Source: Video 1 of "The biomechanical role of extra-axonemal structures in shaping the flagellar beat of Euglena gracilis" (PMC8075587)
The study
The authors combine microscopy of the single-celled, swimming protist Euglena gracilis with a mechanical model of its one emergent flagellum, to ask what sets the shape of the beat.

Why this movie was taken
Earlier shape data came from freely swimming cells, which move and rotate. Here one cell (strain SAG 1224-5/27) is held by gentle suction at the tip of a glass capillary, and the capillary is turned by about 90° between recordings. The four panels are the same cell from four viewpoints, filmed separately, so they need not be in phase. Transmitted brightfield, 20x objective with 1.6x extra magnification, no fluorescent marker. The icon above each panel shows the viewing direction (eye); the green disc is presumably the cell body seen end-on and the red dot its eyespot, used to estimate orientation. Cells with immotile bodies were chosen. Recorded at 1,000 frames per second; playback speed is not stated. No clock or scale bar.

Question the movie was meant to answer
How does the flagellum of a held cell move, and what outline does it trace from each side?

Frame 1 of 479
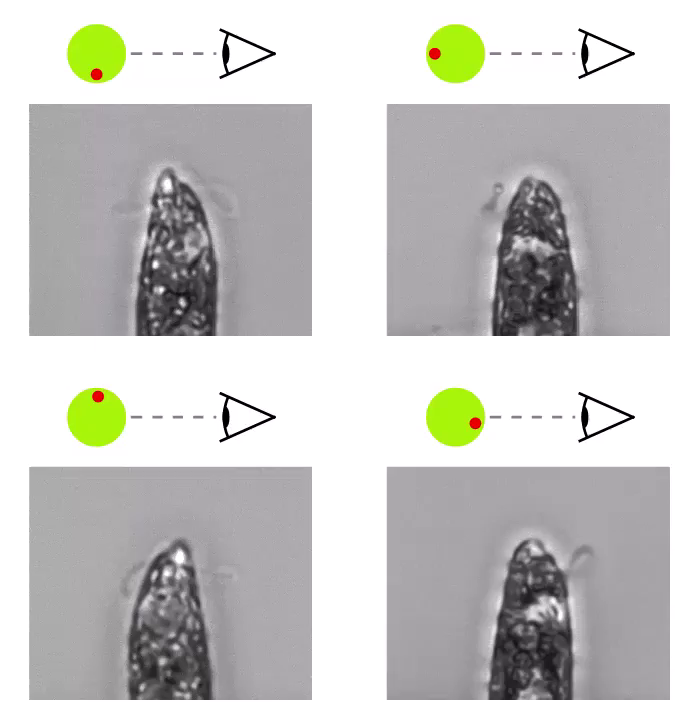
Euglena gracilis swims by beating a single emergent flagellum, rooted in a pocket (the reservoir) that opens at the cell's tapered anterior end. From other work, dyneins slide the microtubule doublets of its axoneme to bend it, while a paraflagellar rod running alongside adds stiffness and asymmetry. The beat pulls the cell forward as it rolls, carrying its eyespot and photoreceptor around to sample light. Holding the cell removes that swimming and rolling, so the four views can test whether the flagellum bends in a plane or through three dimensions.

The cell is now held with its anterior end free, packed with dark bodies, probably chloroplasts, among refractile granules that may include paramylon. The flagellum curves back beside the anterior flanks instead of projecting straight ahead. In the two left views, which face each other, faint flagellar segments lie on both sides of the body. In the two right views, a short curved piece lies on one side only, switching sides as expected for opposite viewpoints. The missing stretches probably pass out of focus or in front of or behind the body, which hints at a non-planar shape. A single frame cannot yet show motion, and the recordings may differ in beat phase.

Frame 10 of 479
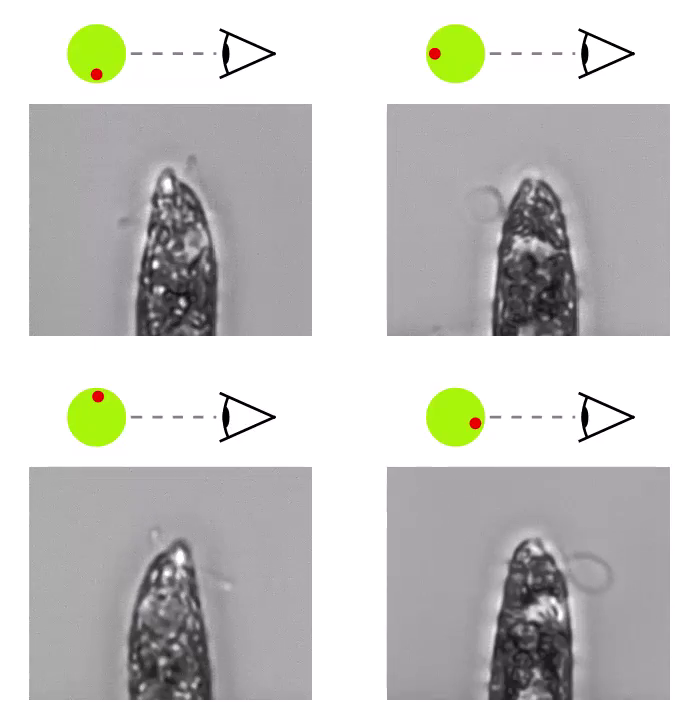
The flagellum is actively reshaping while the body stays still, so the change comes from bending along the flagellum rather than from the cell turning. In the two right views, the short curved piece widens into a rounded loop beside the anterior end, on opposite sides as expected for opposite viewpoints. In the two left views, a new projection rises beside the tip while the older arc on the same flank is still fading, so this is probably a fresh proximal bend rather than the old arc moving forward. The piece on the opposite flank shrinks to a short stub (upper) or narrows to a thin, straight segment (lower), perhaps because it now runs partly along the line of sight or in a plane seen edge-on.

A loop on one side in one view, with pieces either side of the body a quarter-turn away, fits a coil with real depth, probably a helical turn, and strengthens the non-planar reading. Opposite views look roughly mirror-matched, so their phases are probably close. Dynein-driven sliding presumably moves the bends, with the paraflagellar rod perhaps helping twist them out of plane, but neither is visible here. A full beat is not yet seen.

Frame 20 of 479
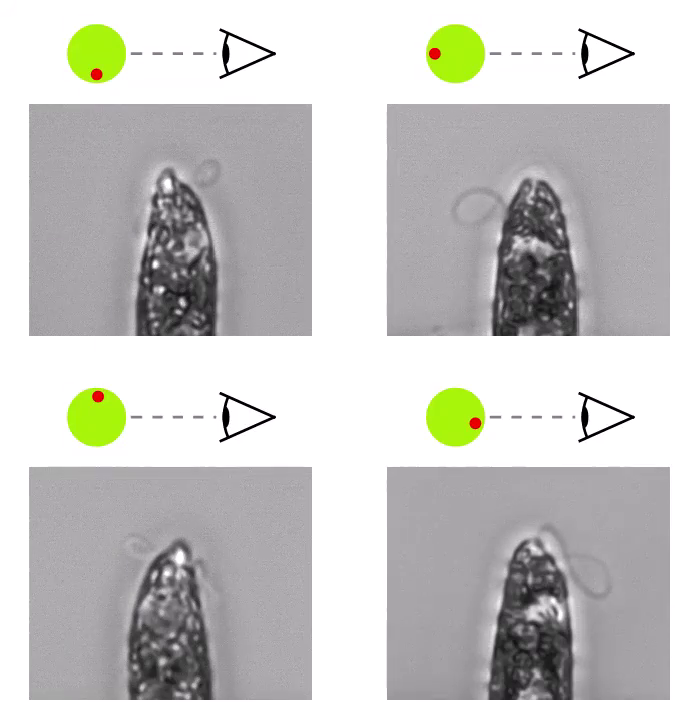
The flagellum is winding into a deeper coil, and its bends now form loops in both sets of viewpoints, while the body stays still. In the left views, the short segment beside the anterior tip curls into a small loop or hook, and the piece on the opposite flank draws in toward the body, almost vanishing in the upper view. In the upper right view, the loop first opens to an arch, then closes again wider and more elongated. In the lower right, the loop lengthens backward as a new arc rises beside the tip.

That arc is probably a fresh bend forming in the proximal flagellum as the earlier one travels outward, as expected if dynein activity passes along the axoneme. A fainter arc also runs from the tip toward the loop in the upper right view, largely hidden by the bright halo around the body. Both viewpoints therefore see the same pairing of a proximal arc and a loop farther out.

Loops in views a quarter-turn apart rule out a bending plane seen edge-on from either direction. A single tilted plane could still give two loops, but the pieces on opposite flanks favour a helical turn.

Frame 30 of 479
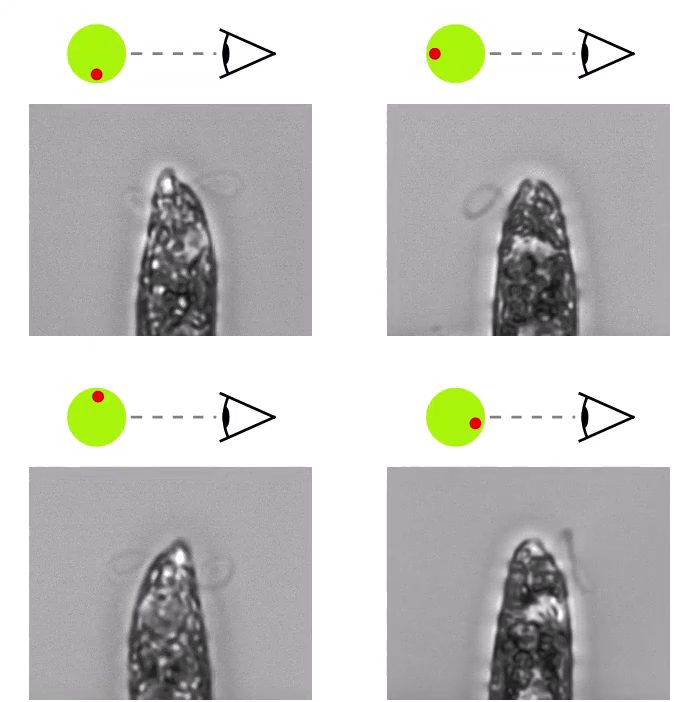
The flagellum is swinging its coil around the anterior end, so its curves open toward one pair of viewpoints as they close toward the other. In the left views, the loop beside the tip lengthens outward, and flagellum reappears on the opposite flank, as a second rounded loop in the lower view and a faint piece in the upper. In the right views, the loop narrows, and in the lower one it collapses to a nearly straight line with a dark forward end. That line is much shorter than the loop it replaces, so the flagellum has probably turned along the line of sight rather than straightened.

Because the body holds still, this turning belongs to the beat. A fixed bending plane would not change its tilt this way, so non-planar motion gains support. Dynein activity that shifts around the axoneme as it travels, with the one-sided paraflagellar rod resisting, could twist the bends like this, but that is inference. The upper right view still shows a narrow loop, consistent with a phase difference.

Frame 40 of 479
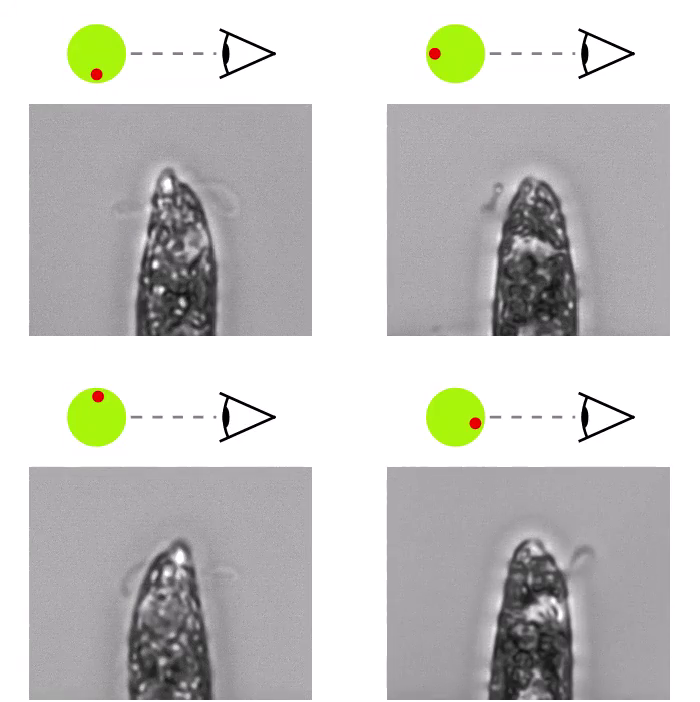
The flagellum is carrying its coil onward, and the upper right view now shows an edge-on turn like the one the lower right view showed about five frames earlier. Its loop narrows to a thick oblique line, then to a short remnant with a tiny ring at the forward end, probably a bend viewed almost along its length. This repeat fits the same beat seen with a small phase lag between recordings, or from viewpoints that are not exactly opposite, rather than different beats.

In the lower right view, the straight line shortens, leans outward from the body as its forward end sinks from ahead of the cell tip to just behind it, then curls into a hook, so a curve reopens after the collapse. In the left views, the closed loops open: one becomes an arch beside the tip (upper) or an arc along the flank (lower), while the opposite piece flattens into a short, nearly straight segment.

The lower right hook recalls the short curved piece at the start, so one beat may be nearly complete, though a second pass is needed to confirm it. Dynein-driven bends renewing near the base would produce such a repeating coil.

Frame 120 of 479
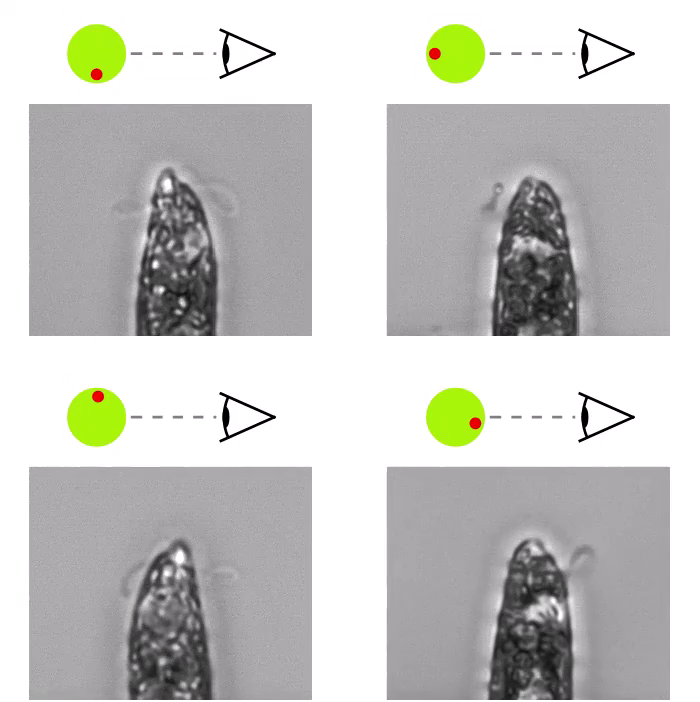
The flagellum traces a closed three-dimensional beat that fills 40 movie frames: every view at frame 120 matches frame 40, with no jump where one pass leads into the next. These passes are not new beats, because the background grain recurs every 40 frames along with the flagellum. Each clip replays one stretch, so it cannot show how regular successive beats are. Each picture is also shown twice, giving 20 pictures per beat. That would be about 50 beats per second if they are consecutive recorded frames, or about 25 if every second one is kept. Reported rates are 20 to 40 per second (PMC11588070), so the rate cannot be read from this movie.

Within the cycle, the flagellum opens from a hook into a broad loop, lengthens it backward, then narrows it to a line and re-forms the hook (lower right). The quarter-turn views form and open loops too, with segments on both flanks, while the right views keep the loop on one side. The flagellum thus sweeps an off-centre, turning coil, much like the lasso-like motion described for this species (PMC8075576). Because this happens with the body held still, free rolling is not needed to produce it. In free cells, such lopsided forcing probably drives the roll.

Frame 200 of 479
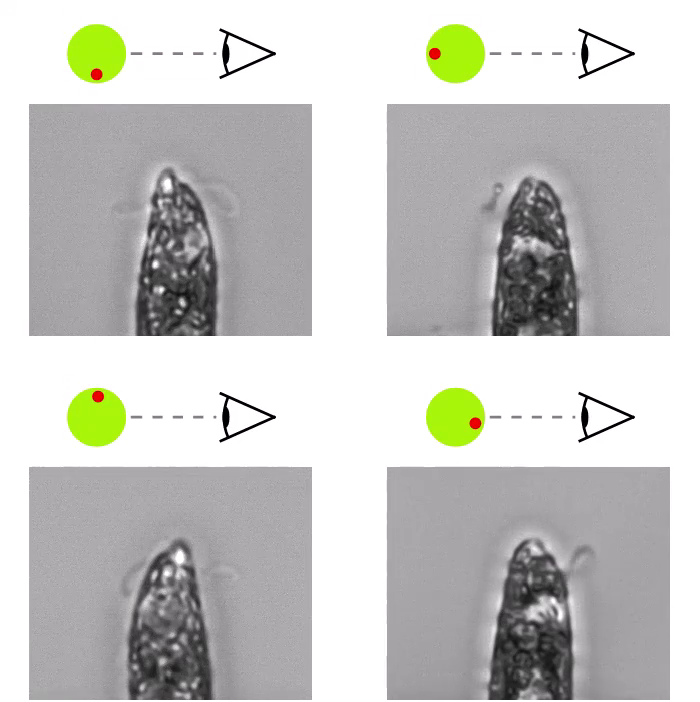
The flagellum shows the same recorded beat twice more, and all four views match frame 120. The body neither rolls nor changes shape within the beat, so the flagellum alone still accounts for the motion. Because the clip is replaying, the match adds no evidence for stability.

The cycle does show how one beat leads into the next. In the lower right view, a new arc rises beside the anterior tip while the older loop is still present farther out, so the flagellum carries two bends at once. The older loop then fades, the arc collapses to an edge-on line, and a hook reappears. That hook is probably the arc itself, which would open into the next loop as it travels outward. Such overlap fits dynein starting a new bend near the base before the previous one has run off the end, keeping thrust nearly continuous in a free swimmer.

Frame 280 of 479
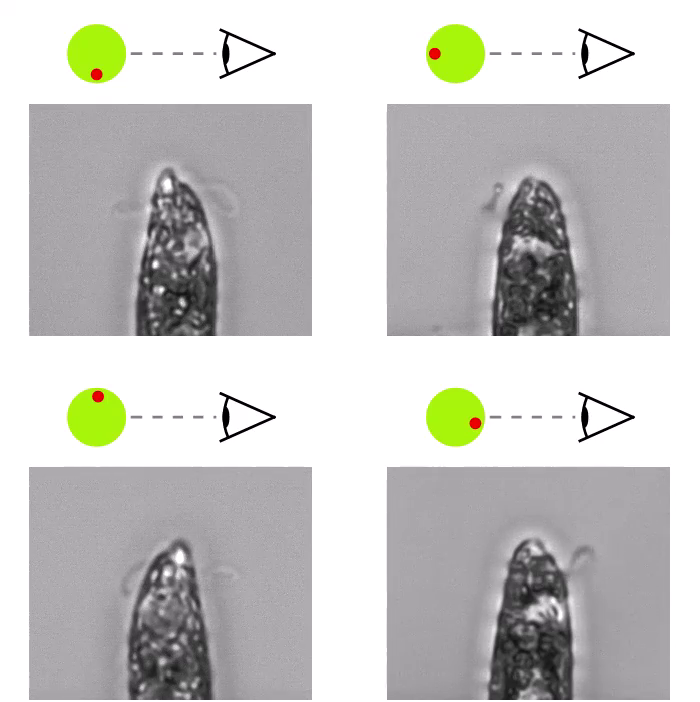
The flagellum brings no new beat here: the same recorded cycle replays twice and all four views match frame 200, with the body still and undeformed. The match says nothing about endurance.

Within the cycle, the projected shape changes at an uneven pace. In the lower right view, the hook opens into a loop within about five frames, and the loop then shifts backward for about twenty before the flagellum turns edge-on. That loop and the newer arc beside the tip join in an S or partial figure-eight, so the flagellum probably reverses its curvature, and perhaps its twist, along its length.

The upper right view carries the same pairing in mirror image: a faint arc bends over the tip and runs down into the loop, partly masked by the bright rim of the body. The S shape therefore appears from both sides of the cell, which makes it more likely to belong to the flagellum than to one line of sight.

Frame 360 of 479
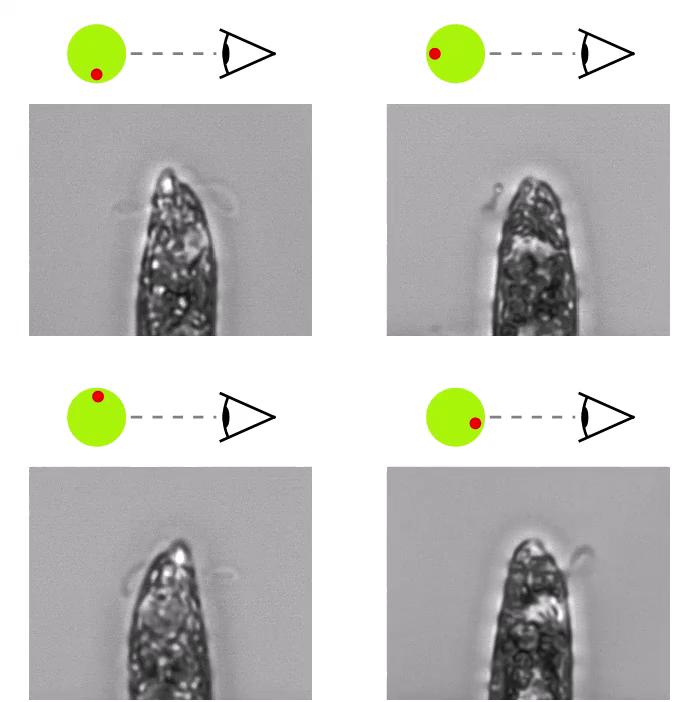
The flagellum is shown in the same recorded three-dimensional beat twice more, and all four views match frame 280 at the same phase. The body still neither rolls nor deforms. The replay cannot show whether beat frequency holds or drifts.

Within the cycle, both left views show a loop on each flank at once, in the lower one around frames 345–355 and more faintly in the upper one from about frame 348, while in the right views the flagellum stays on one side. Together these suggest an asymmetric, double-looped path: it lies mainly beside one flank but is broad enough to extend past both edges of the body when seen from a quarter-turn away. Bends of opposite twist along the flagellum could give this shape, with the paraflagellar rod probably biasing it, though handedness and molecular activity cannot be read here.

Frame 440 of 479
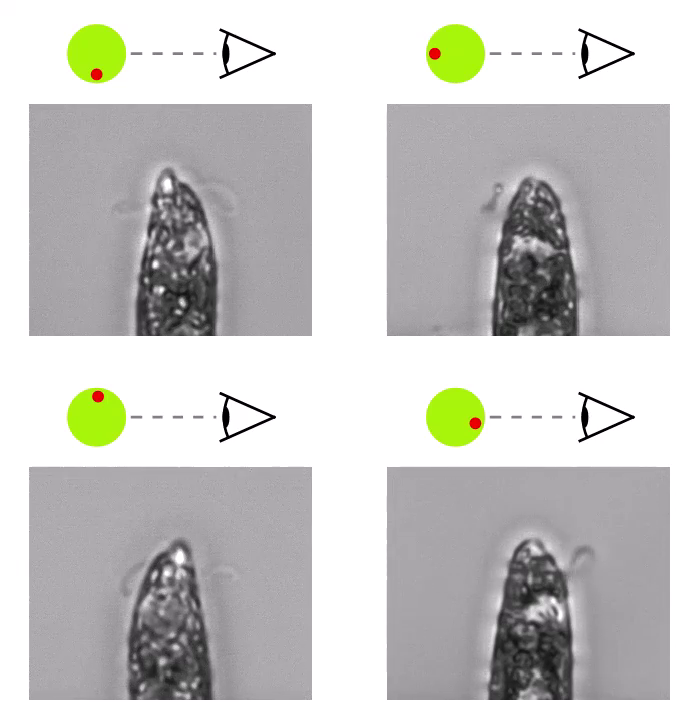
The flagellum is still shown in the same recorded non-planar beat, replayed twice since frame 360, and the body neither rolls nor changes shape. The match says nothing about endurance.

In the lower right view, the flagellum spends about half the cycle as a loop moving backward along the flank. Over that time its proximal arc climbs from beside the body to well ahead of the cell tip. It then turns edge-on, and its forward end sinks steadily for about 14 frames, from ahead of the tip to just behind it, where it re-forms the hook. The rise takes about 18 frames, so the two are not very unequal, and the forward end does not snap back. In a free cell, the backward-moving loop probably does much of the pulling as the next bend is prepared ahead of it. Flow and force are not visible, so this stays a guess.

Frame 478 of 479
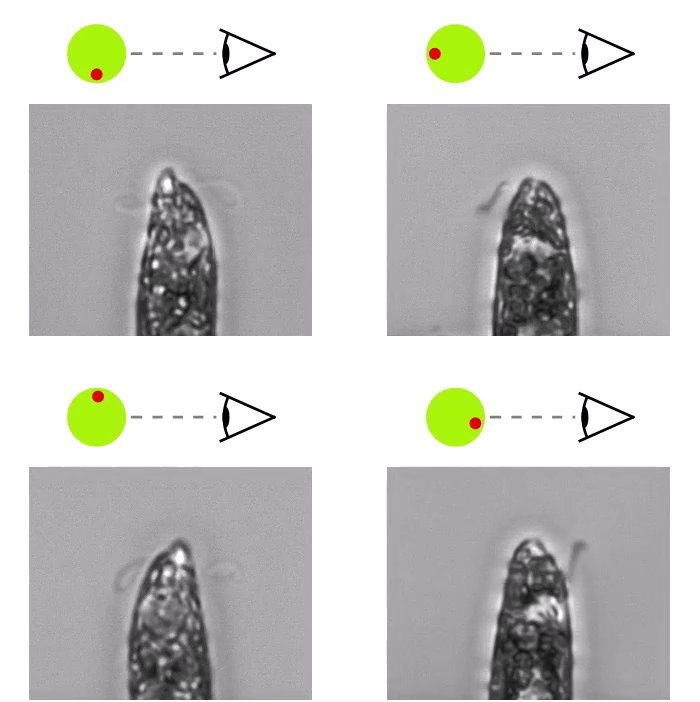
The flagellum is shown through almost one more pass of its recorded beat, ending just short of the starting phase, while the body stays still. In the lower right view, the hook opens into a round loop, which drops backward and stretches as a new arc rises over the tip. The arc and loop then flatten to an edge-on line, whose forward end is just starting to curl into the next hook. The upper right view reaches its widest loop several frames later, from a small phase lag or a viewpoint not exactly opposite.

As the right views close to lines, the left views show loops on both flanks, then opening. Allowing for unsynchronised recordings, the flagellum probably lies briefly in a broad, flattened double loop facing the left viewpoints, then twists out of it.

The held cell therefore beats a one-sided, non-planar, double-looped coil from a body that stays still. Travelling dynein activity working against an off-axis paraflagellar rod could produce this shape, and a published model reaches it that way, with dynein activity that alone would give a planar beat (PMC8075576). The movie shows only the outline, not the forces.

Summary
Euglena's single emergent flagellum bends in repeating waves, probably driven by dynein sliding its doublets, and normally pulls and rolls the cell. Here the held body stays still and undeformed, so the changing shapes belong to the flagellum. Each view shows one beat of 40 movie frames, made of 20 pictures shown twice each. That would be about 50 beats per second if the pictures are consecutive recorded frames, or 25 if every second one is kept. The movie does not settle which.

In the lower right view, a short hook (frame 1) opens into a loop by about frame 10. The loop moves backward while a new arc forms beside the tip (frame 20), then turns edge-on (frame 30) and re-forms a hook by frame 40. The overlap of loop and arc suggests a new bend starts near the base before the old one ends. The twelve passes in the movie are one recorded stretch replayed, since even the background grain recurs. They give no evidence that successive beats are regular or sustained.

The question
The flagellum beats in three dimensions, as a one-sided, turning coil. In the right views it stays beside one flank, tracing loops that open and collapse to a line (frames 10–40), with an arc over the tip leading into the loop from both sides. In the left views it extends past both flanks, at times with a loop on each (frames 30, 345–355). A fixed bending plane would not produce these changes. This happens without swimming or rolling, so neither is needed to generate it.

The movie answers clearly that the beat is non-planar, but only partly what its full outline is. Faint, hidden stretches and unsynchronised views leave the double-looped path and its handedness inferred, and mechanical cause is untested here.

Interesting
1. The coil is offset about a quarter-turn from the eyespot: the right views, looking along the eyespot axis, show it on one side only. This fixed offset could help couple light sensing to steering. Confidence is moderate, because this is one cell with estimated orientation. Test: image eyespot and flagellum together in many cells, before and after a light step.

2. In the lower right view, the proximal arc climbs ahead of the tip over about 18 frames while the older loop moves backward, then sinks over about 14 as the flagellum turns edge-on. The next bend is thus set up during the current one, which could smooth thrust. Confidence is moderate for the overlap and low for its function, since one replayed beat is shown. Test: three-dimensional tracking with flow measurement over many beats.

3. Loop and arc join in an S or partial figure-eight in both right views, which could mean that curvature or twist reverses along the flagellum, perhaps shaped by the paraflagellar rod. Confidence is moderate for the shape and low for its cause. Test: high-speed holography of normal cells and cells depleted of rod proteins by RNA interference.

